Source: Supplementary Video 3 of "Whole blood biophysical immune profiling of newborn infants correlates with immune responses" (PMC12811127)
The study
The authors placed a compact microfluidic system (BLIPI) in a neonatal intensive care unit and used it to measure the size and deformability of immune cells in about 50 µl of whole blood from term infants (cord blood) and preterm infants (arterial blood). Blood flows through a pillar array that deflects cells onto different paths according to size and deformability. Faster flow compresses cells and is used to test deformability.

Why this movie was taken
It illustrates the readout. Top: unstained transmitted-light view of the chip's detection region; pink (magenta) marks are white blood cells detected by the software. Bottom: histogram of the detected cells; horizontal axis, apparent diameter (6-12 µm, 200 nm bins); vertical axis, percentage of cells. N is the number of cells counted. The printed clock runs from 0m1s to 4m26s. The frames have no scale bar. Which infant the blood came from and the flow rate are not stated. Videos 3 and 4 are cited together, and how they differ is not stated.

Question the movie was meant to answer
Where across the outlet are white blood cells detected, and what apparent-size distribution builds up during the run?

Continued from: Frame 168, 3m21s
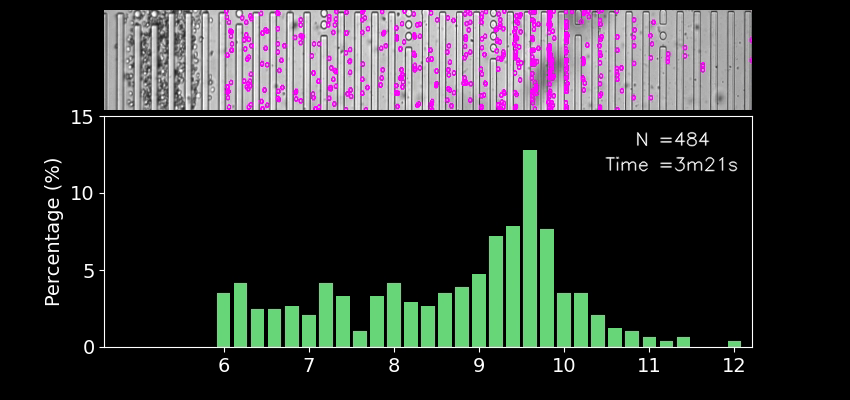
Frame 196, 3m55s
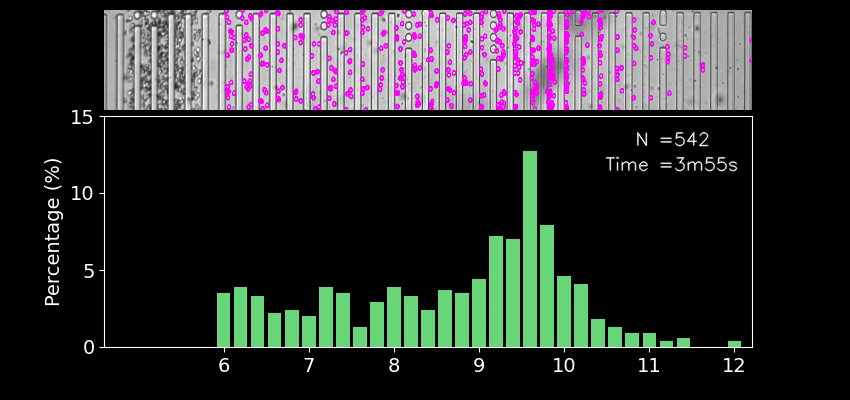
The leukocytes keep the same overall mixture, but fewer of them now reach the outlet. About 1.7 detections arrive per second, against roughly 2.4 through the first three minutes, while the presumed red-cell stream looks as dense as before. Leukocytes settling or sticking upstream, or a patch of blood poorer in them, could thin the supply without a general loss of flow; the outlet view cannot tell which.

Of 58 new detections, 31 are at 8.8-10.4 µm and 14 at 6.0-7.4 µm, so those shares stay at 53% and 25%. The crest at 9.6 µm gains seven and holds at 13% (69 counts).

Within the main class, 10.0-10.2 µm gains 13 counts and rises from 7% to 9%, while 9.4 µm gains none. These 13 arrive in only five short episodes of two or three counts in one lane, so they probably represent about five cells. The upper side therefore fills mainly through repeat counting, and the unmoved crest argues against a general stiffening.

Two detections join 11.0 µm between 3m32s and 3m44s, so highly deflected leukocytes are still present but rare. The presumed red cells stay below 6 µm.

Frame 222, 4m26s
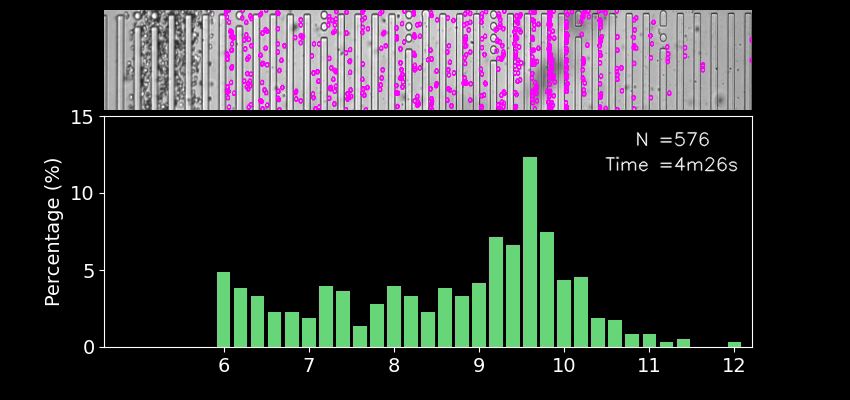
The leukocytes hold their crest position as their supply falls further, and detections accumulate beside the presumed red-cell stream. Only 34 arrive in 31 s, about 1.1 per second and less than half the rate of the first three minutes, although the red-cell stream remains dense. Leukocytes depleted, settled or held upstream could explain this, but the cause is outside the view.

Nine of the 34 fall at 6.0 µm, raising that bin from 19 to 28. They come in five episodes, three between 4m0s and 4m15s and two in the last five seconds, mostly as pairs that may each be one object, so this is not one brief burst. Even as five of about 24 objects this is more than before. Because 6.2 and 6.4 µm gain one each, red-cell doublets or nucleated red cells seem likelier than new lymphocytes, though small lymphocytes remain possible.

The main group gains only nine (52%). Four counts at 10.2 µm and three at 10.6 µm, from about two cells each, do not change its upper side.

The run ends with detections from 6 to 12 µm: one crest at 9.6 µm (71 of 576), probably granulocytes, a broad low shelf of smaller or softer cells, and a rare far tail. Its early, unmoved crest suggests stable sorting of a similar mixture despite the thinning supply.

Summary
Newborn whole blood is sorted by how far each cell is displaced as it flows past pillars. Small, flexible red cells follow the flow, while rounder, nucleated leukocytes are bumped sideways, farther when they are larger or less compressible. Throughout the movie, a dense stream, almost certainly red cells, stays below 6 µm, apart from the marked leukocytes.

Seven detections at 1 s show only a wide spread, and the pair at 12 µm is probably false. By 13 s (36) detections concentrate at 9.2-10.4 µm, and by 28 s (81) a small-diameter arm reaches 6 µm. Early gaps suggested separate classes, but later cells filled them. The highest point settles at 9.6 µm by 46 s and stays there to 4m26s (576), while 8.8-10.4 µm holds about half. Supply is near 2.4 detections per second for three minutes, then falls to about 1.1 in the last half minute, although the red-cell stream stays dense. The crest does not move, so no general softening or stiffening is seen.

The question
The movie answers this clearly for detected position and apparent size. Marks lie from 6 to 12 µm, separate from the red-cell stream. The final frame shows one crest at 9.6 µm (12%, 71 of 576), about 52% at 8.8-10.4 µm, a broad shelf with 26% at 6.0-7.4 µm, and about 5% above 10.4 µm. Frames at 13 and 28 s show how misleading small samples are; 2m14s and 4m26s show the stable shape.

N counts detections rather than distinct cells. Marks appearing together in one lane are about four times as common as chance predicts and usually share one line along the flow, so single cells are evidently recorded repeatedly. Counting each lane once per frame leaves about 416, with almost the same shares (crest 11%, main group 49%, shelf 26%), so the shape survives but precision is overstated.

It answers only partly what the distribution means. Cell types are unlabelled, apparent diameter mixes size with stiffness, and one run cannot compare infants or flow rates. Leukocytes leaving below 6 µm could go uncounted.

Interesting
1. The leukocytes form one crest with a long shelf of smaller or softer cells. This could be abundant granulocytes plus lymphocytes, or compliant granulocytes; I have moderate confidence in the pattern, low in cell types. On the same chip, Video 4 reaches 530 detections in one minute and peaks at 7.0 µm, with almost nothing at 9.6 µm. Faster shear lowers leukocyte apparent size in other blood work (PMC4213443), so faster flow could explain both, but a different sample cannot be excluded. Running one sample at several flow rates, then staining the fractions for CD45, CD3, CD19, CD14 and CD15, would separate identity from stiffness.

2. Detections gather at 6.0 µm, beside the red-cell stream, around 28 s and after 4m0s, even after allowing for repeats. They could be nucleated red cells, which cord blood contains (PMC3964768), red-cell doublets or small lymphocytes; confidence is low, and a detection cutoff could shape this edge. Staining for DNA, CD235a and CD45, with tracking to exclude repeat counts, would distinguish them.

3. Leukocyte supply falls by more than half late in the run while red cells keep flowing. I have good confidence in the fall, low in the cause: settling, adhesion upstream or uneven blood. The earlier bursts need no clustering, since arrivals look random once repeats are removed. Imaging the inlet, remixing the sample, or coating the channel and blocking integrins would test these causes.

